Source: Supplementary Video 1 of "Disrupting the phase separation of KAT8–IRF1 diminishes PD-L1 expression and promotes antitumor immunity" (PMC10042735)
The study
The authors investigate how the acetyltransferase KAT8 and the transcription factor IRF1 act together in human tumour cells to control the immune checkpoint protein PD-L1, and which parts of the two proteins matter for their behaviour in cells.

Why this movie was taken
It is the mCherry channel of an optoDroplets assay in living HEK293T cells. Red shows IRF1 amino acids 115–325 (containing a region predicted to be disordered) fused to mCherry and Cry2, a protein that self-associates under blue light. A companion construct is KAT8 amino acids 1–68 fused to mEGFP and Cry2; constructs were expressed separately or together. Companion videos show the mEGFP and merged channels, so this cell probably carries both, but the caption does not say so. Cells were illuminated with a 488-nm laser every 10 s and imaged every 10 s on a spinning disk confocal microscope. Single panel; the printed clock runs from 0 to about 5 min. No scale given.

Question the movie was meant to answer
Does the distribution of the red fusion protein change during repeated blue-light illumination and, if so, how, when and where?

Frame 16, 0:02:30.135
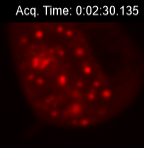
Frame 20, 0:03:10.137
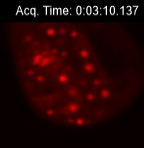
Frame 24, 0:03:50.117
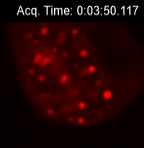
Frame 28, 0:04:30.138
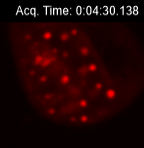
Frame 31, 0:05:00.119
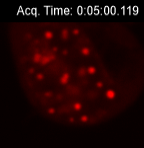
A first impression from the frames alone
Three changes attributed to separate causes occur together at one nuclear end, which could reflect a single local tilt or shift in depth. Between about 200 and 220 s the edge droplet brightens strongly, its inner neighbour fades to a blur, and the smaller patch becomes a sharp round droplet with a dim streak. The notes read the first as a probable late fusion, the second as loss of focus and the third as separation. Their coincidence suggests a shared cause, such as the nucleus tilting or rolling, that moved some bodies into focus and others out. Transfer of material from the fading neighbour to the growing one without contact is a less likely alternative, because the neighbour broadens rather than simply shrinking. The brightening lasts to the end, so a real gain of material also remains possible.

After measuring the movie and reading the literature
Droplets drift through focus at one nuclear end
In the one nucleus filmed, several light-induced droplets at one end changed at about the same time (near 210 s); three of them faded by going out of focus, but whether one shared tilt caused all the changes, or whether the brightest droplet truly grew, cannot be settled from a single plane.

Blue light gathers the two Cry2 fusions in this nucleus into droplets. The first reader asked whether three changes at one end near 210 s are really one tilt. This is one event in one cell, in one plane, without z-stacks, so a tilt cannot be tested directly.

The three changes are real and appear in both channels. The edge droplet gains at least 1.7-fold in red and 1.9-fold in green; its neighbour falls to about half. The patch keeps its signal but becomes round and moves about 5 pixels away from a dim streak. Two more inner bodies also fade.

The firm result is narrow. All three fading bodies broaden as they dim, in red and green. Leaving the focal plane does that; losing material should not. These fades are therefore best read as loss of focus, an imaging effect.

The shared cause is weaker than it first looked. In a disc chosen by eye, the step into frame 22 was larger than elsewhere (p=0.002 green, 0.006 red). Allowing for every place and frame in which such a cluster could have been noticed, p rises to 0.27 and 0.65. The nucleoplasm between droplets does not change specially at this end, the nuclear outline does not jump, and onsets spread over 20-40 s. Before the event the edge droplet and its neighbour rose and fell together, not in opposition. Rim bodies do not all gain: two rise only in green and one not at all. A local depth shift remains plausible, at about even odds with separate events.

The edge droplet is undecided. Constant width with rising, lasting signal and a brief elongation suggest fusion with an unseen body. But its red width follows the defocus relation, other droplets gain fitted signal at near-constant width too, and it had earlier dimmed and blurred reversibly. Transfer without contact is unlikely because the losers broaden, although summed losses are close to the gain.

The paper shows this cell only to 30 s (Fig. 3h), shows fusion of full-length condensates elsewhere, and shows condensates spread through the depth of a nucleus. That cell movement and deformation confound nuclear-body tracking has been published, and coalescence of light-induced condensates is common.

The useful message is a caution: brightness of single droplets in this movie should not be read as growth or dissolution. Fast z-stacks in repeat cells would decide the rest.

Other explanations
1. Separate depth crossings, a sideways move and perhaps a fusion that fall together by chance: about 45%. For: corrected clustering p=0.15-0.65, staggered onset, and droplets elsewhere also change in the same interval (green log changes: body 8 +0.68, body 36 +1.28, rest mean 0.30). Against: the maximum lands in frame 22 at this end in both channels, but the two channels share one focus and are not independent.
2. Real gain in the edge droplet by fusion out of plane (compatible with either account): about 35%. For: at least 1.7x red and 1.9x green at constant width; green axis ratio 1.15-1.17 in frames 20-22, then 1.03-1.05; gain persists; two bodies appear to join at this rim in frames 10-14 (by eye). Against: red width change matches the defocus relation (-0.061 observed, -0.065 predicted; green misses, -0.04 against -0.19, but is saturated); bodies 0, 16 and 8 also gain fitted signal (1.3-2.5x) at near-constant width, so this pattern is not special to the edge droplet; body 0 had axis ratios of 1.3; sectioning a large sphere nearer its centre can do the same.
3. Transfer without contact: about 5%. For: summed loss of 11, 20 and 22 (about 3700 red, 5900 green) is near the gain (at least 4400 and 6500). Against: 3 of 3 losers broaden, 22 starts earlier, and small rim body 16 does not dissolve.
4. Whole-field focus jump, display rescaling or splice: under 5%. Bodies 3, 5, 7 and 14 hold within 0.18 log units; frame differences are ordinary.

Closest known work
Nearest: PMC535927 (passages read): cells move and deform, these motions overlay true nuclear-body movement and must be registered, using 3-D stacks. Same confound; differs in vimentin bodies and beads. Nothing of principle is left as new; only this example is.
PMC12254321 (passages read): light-induced nuclear condensates coarsen over 3 min with frequent coalescence; would make real growth ordinary. Different constructs and cells.
PMC11574006 (passages read): nuclear deformation in confined migration makes condensates deform and coalesce, with z-stacks; squeezed cells, unlike here.
PMC10104779 (not opened; abstract opening in search): sizes set by nucleation then coalescence.
PMC10042735 (source, passages read).

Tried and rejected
Scan-corrected clustering: not significant. Masked nucleoplasm texture: no end-specific drop. Pre-event covariation: edge droplet and neighbour moved together, against a simple see-saw; body 0 opposed the edge droplet before (r=-0.84 green, -0.68 red) yet rose with it at the event in green. Rigid displacement of end bodies: stable-set residual 1.3-2.2 px, too large to resolve a tilt. Nuclear outline: no jump. End/rest permutation with the end taken as all bodies below y=85, red: p=0.12. Red fits of faded bodies fail after frame 23 (widths 4-7 px), so frames 22-23 are used for width. The time scan in a check crashed and was rerun. Positive control: body 11, blurred by eye, is recovered as dimmer and wider.

